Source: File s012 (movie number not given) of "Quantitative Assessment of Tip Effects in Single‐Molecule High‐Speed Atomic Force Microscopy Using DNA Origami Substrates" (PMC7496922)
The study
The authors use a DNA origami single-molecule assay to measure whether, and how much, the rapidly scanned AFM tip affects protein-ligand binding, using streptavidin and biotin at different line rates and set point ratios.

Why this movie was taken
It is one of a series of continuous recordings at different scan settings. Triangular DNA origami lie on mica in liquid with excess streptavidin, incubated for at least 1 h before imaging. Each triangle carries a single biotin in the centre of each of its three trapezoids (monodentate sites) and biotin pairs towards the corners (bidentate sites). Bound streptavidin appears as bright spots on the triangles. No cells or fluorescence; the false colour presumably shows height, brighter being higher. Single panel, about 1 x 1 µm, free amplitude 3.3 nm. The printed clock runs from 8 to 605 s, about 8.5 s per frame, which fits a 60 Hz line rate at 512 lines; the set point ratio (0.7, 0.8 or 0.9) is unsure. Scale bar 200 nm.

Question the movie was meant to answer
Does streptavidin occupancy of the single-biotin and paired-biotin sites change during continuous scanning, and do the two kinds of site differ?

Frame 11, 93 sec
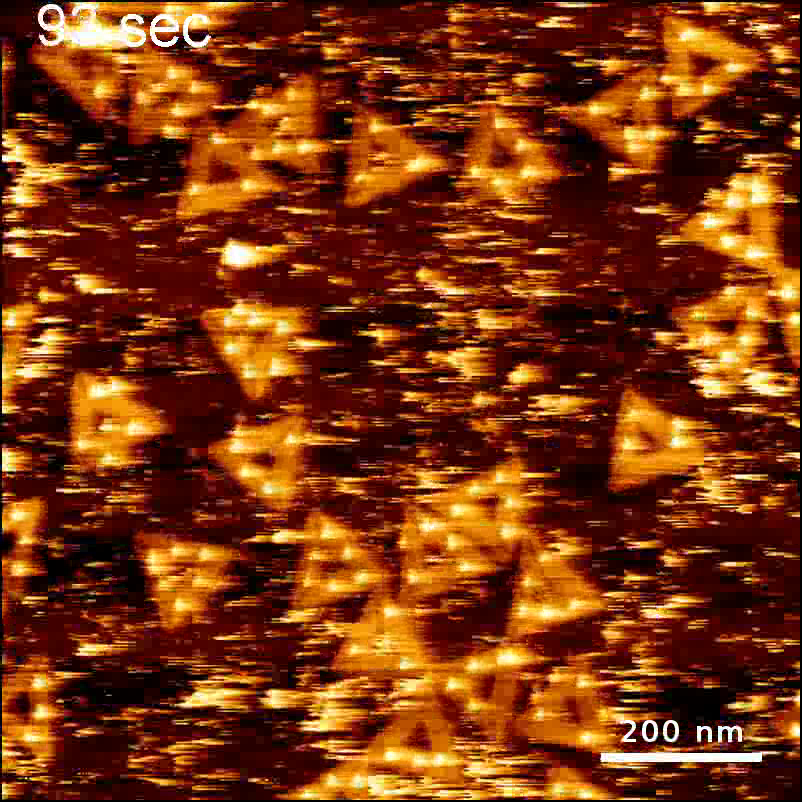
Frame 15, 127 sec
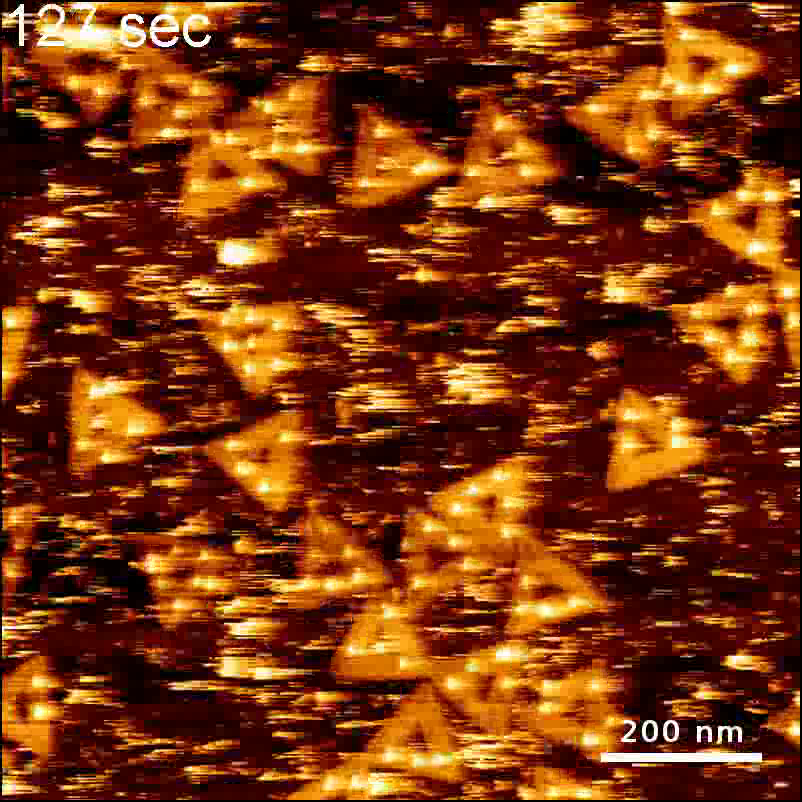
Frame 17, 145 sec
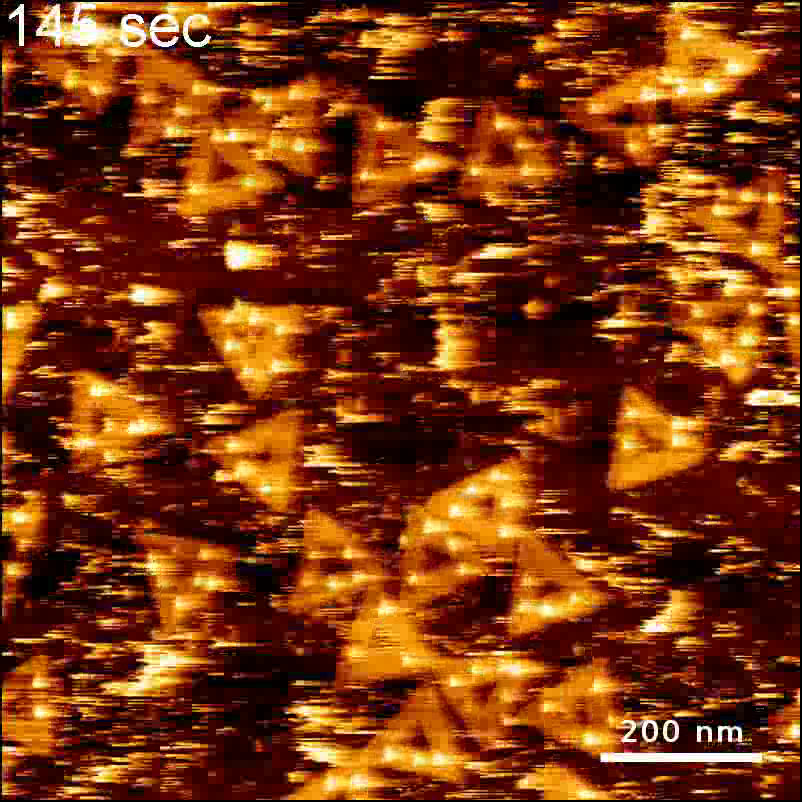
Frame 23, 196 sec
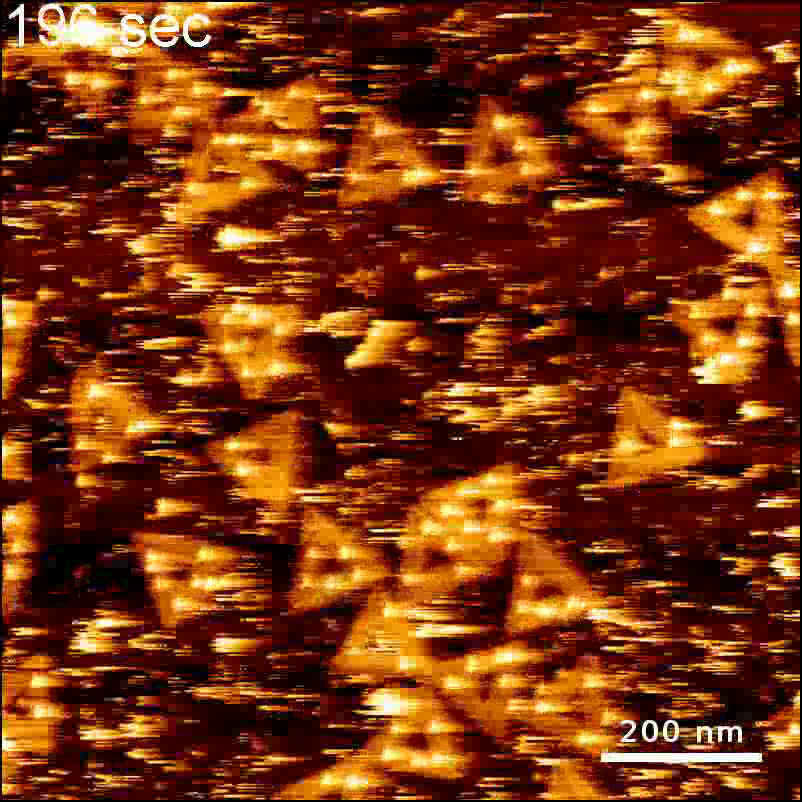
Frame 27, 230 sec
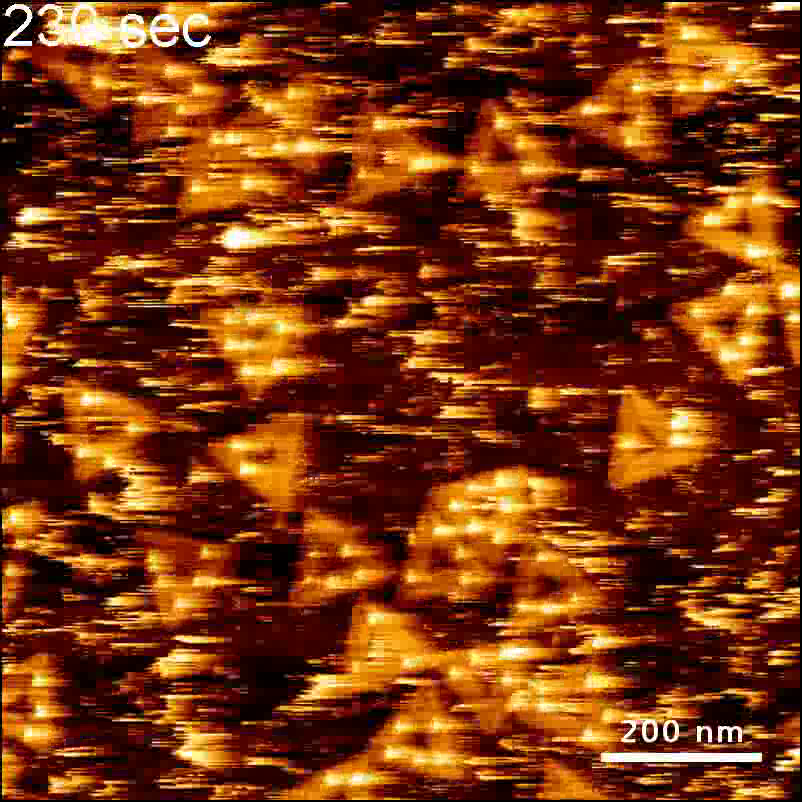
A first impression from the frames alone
All first losses of bidentate streptavidin fall in one short burst that coincides with origami turning and poor tracking. On ten counted triangles, five of 29 filled paired sites emptied between 127 and about 170 s. No other counted paired site was first lost in the remaining ten minutes; one refilled site emptied again at 409 s. In the same window the lower-central triangle first turned by 15-20°, and many upper triangles blurred at 145 s. Independent spontaneous release should be spread over the recording, so the clustering suggests a shared episode such as a tip change, a drift in effective force or a feedback lapse. If so, losses of the strong bond report rare force excursions and not the nominal set point. The frames show the losses, the turn and the blur; the common cause is inference. The numbers are small and part of the burst could be reduced spot contrast. However, both base corners of one triangle stayed smooth long after tracking recovered.

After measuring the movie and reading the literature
Five strong-site losses cluster; no tip glitch seen
During ten minutes of fast AFM scanning, 5 of 43 followed paired-biotin sites on DNA triangles lost their streptavidin within about 45 seconds, but picture quality did not change then and four of the five later refilled, so a shared tip or feedback fault is neither shown nor fully excluded.

Three tests this claim needs could not be run: the cantilever amplitude or error channel is not in the file, no blind recount was made, and paired and single sites were not separated in companion movies. The cause therefore remains inference.

Triangular DNA origami present single biotins at mid-side and biotin pairs near the corners. The first reader saw five corner streptavidins vanish in one burst and proposed a shared force or feedback episode, tied to a turning triangle and blurred frames.

The losses are real. Of 43 corner sites followed with local tracking, five emptied: two triangles at frame 15, both base corners of the left-pointing triangle at frames 17 and 18, and the right-hand triangle at frame 20, the last with uncertain site type. Empty levels are far below filled neighbours. No clear later first loss was found; two short dips near frame 36 fall in the dimmest frames, and one triangle became untrackable. Four of five corners refilled, one by frame 26 and one as late as frame 64, so vacancy was reversible.

The proposed cause is not supported. Image roughness, background and frame correlation show no step at frames 14-21; retained spots fade slightly then but dim most at frames 31-45, without clear corner losses. The central triangle turns at frames 16-20, after the first losses, and again by up to 24 degrees at frame 27 and 14 at frame 62. In my count, single-site losses start at frame 8 and only 3 of 14 fall at frames 14-20.

Some evidence goes the other way. The cluster is improbable under a constant rate (P about 0.0002) and still unusual under the weak-site schedule (0.003-0.04, window chosen afterwards). The authors' plot shows single-site yield falling from 80 to 60% at about 145-180 s. So a hidden episode is not excluded. I favour early tip-assisted turnover with partly chance clustering.

Among three companions measured, untyped losses concentrate early in s017 (17 of 44 at frames 10-18), less in s011 (9 of 33), and s006 cannot tell.

The SI identifies the movie as SR 0.9, 60 Hz. Fig S5 shows corner yield dipping by one site at 135-150 s and near 180 s, and falling again at 410 s, not a five-site burst. Figure 5 and Figs S6-S9 were not viewed. Tip-induced bidentate loss and recovery are in the text and, in a related system, in PMC11475364. What is left is the timing of five events in one movie.

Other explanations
1. Brief force excursion, tip change or feedback lapse (about 20%). For: the timing cluster; E turns at f16-20; the authors' single-site yield drops 80 to 60% in the same window; all five sites lie at about y 410-560. Against: in my count only 3 of 14 weak-site losses fall in f14-20 while 5 precede it; the five losses are staggered over f15, 15, 17, 18, 20; no image-quality step; E turns again and contrast is worst later without clear paired first losses. The decisive test, the amplitude-error channel, cannot be run.

2. Incomplete pairs, some 'corner' sites carrying one usable biotin, or a misassigned site (about 15%; inference). It would put a labile subset on the weak-site schedule. B is suspect by geometry. Untested.

3. Reduced spot contrast with protein present (about 5%). Against: empty levels of 350-420 beside filled sites near 600 in the same frames, and abrupt refilling. A slight fade of retained spots at f16-20 is real but small.

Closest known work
PMC7496922 (opened, source paper; nearest): same movie; reports tip-induced mono- and bidentate loss, rebinding and early decay. Differs: averages only. Left as new: the individual event times, i.e. 5 of 43 paired sites first lost within f15-20.

PMC11475364 (opened, passages read): HS-AFM of streptavidin on origami with mono- and bidentate linkers at 20 frames per s; on/off fluctuations, bidentate occupancy falling by 10% or less, loss attributed to the tip. Same: reversible bidentate vacancy and tip-driven loss. Differs: other origami and instrument; no burst in the passages read.

PMC12257290 was seen in search only, not opened. Four searches found no report of clustered losses.

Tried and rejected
First contact sheets were mis-centred and redone. The first multi-movie run returned no output and was redone per movie. The automatic detector recovers known main-movie losses (C 15, D 15, A 17, B 20) but also counts sites on triangles that moved, so companion totals are rough; s006 was scored from frame 12 and misses its earliest losses. E-left as a sixth loss was not accepted after rotation correction. Fisher's test for burst specificity (p=0.005) was set aside because the window was chosen on the same data.

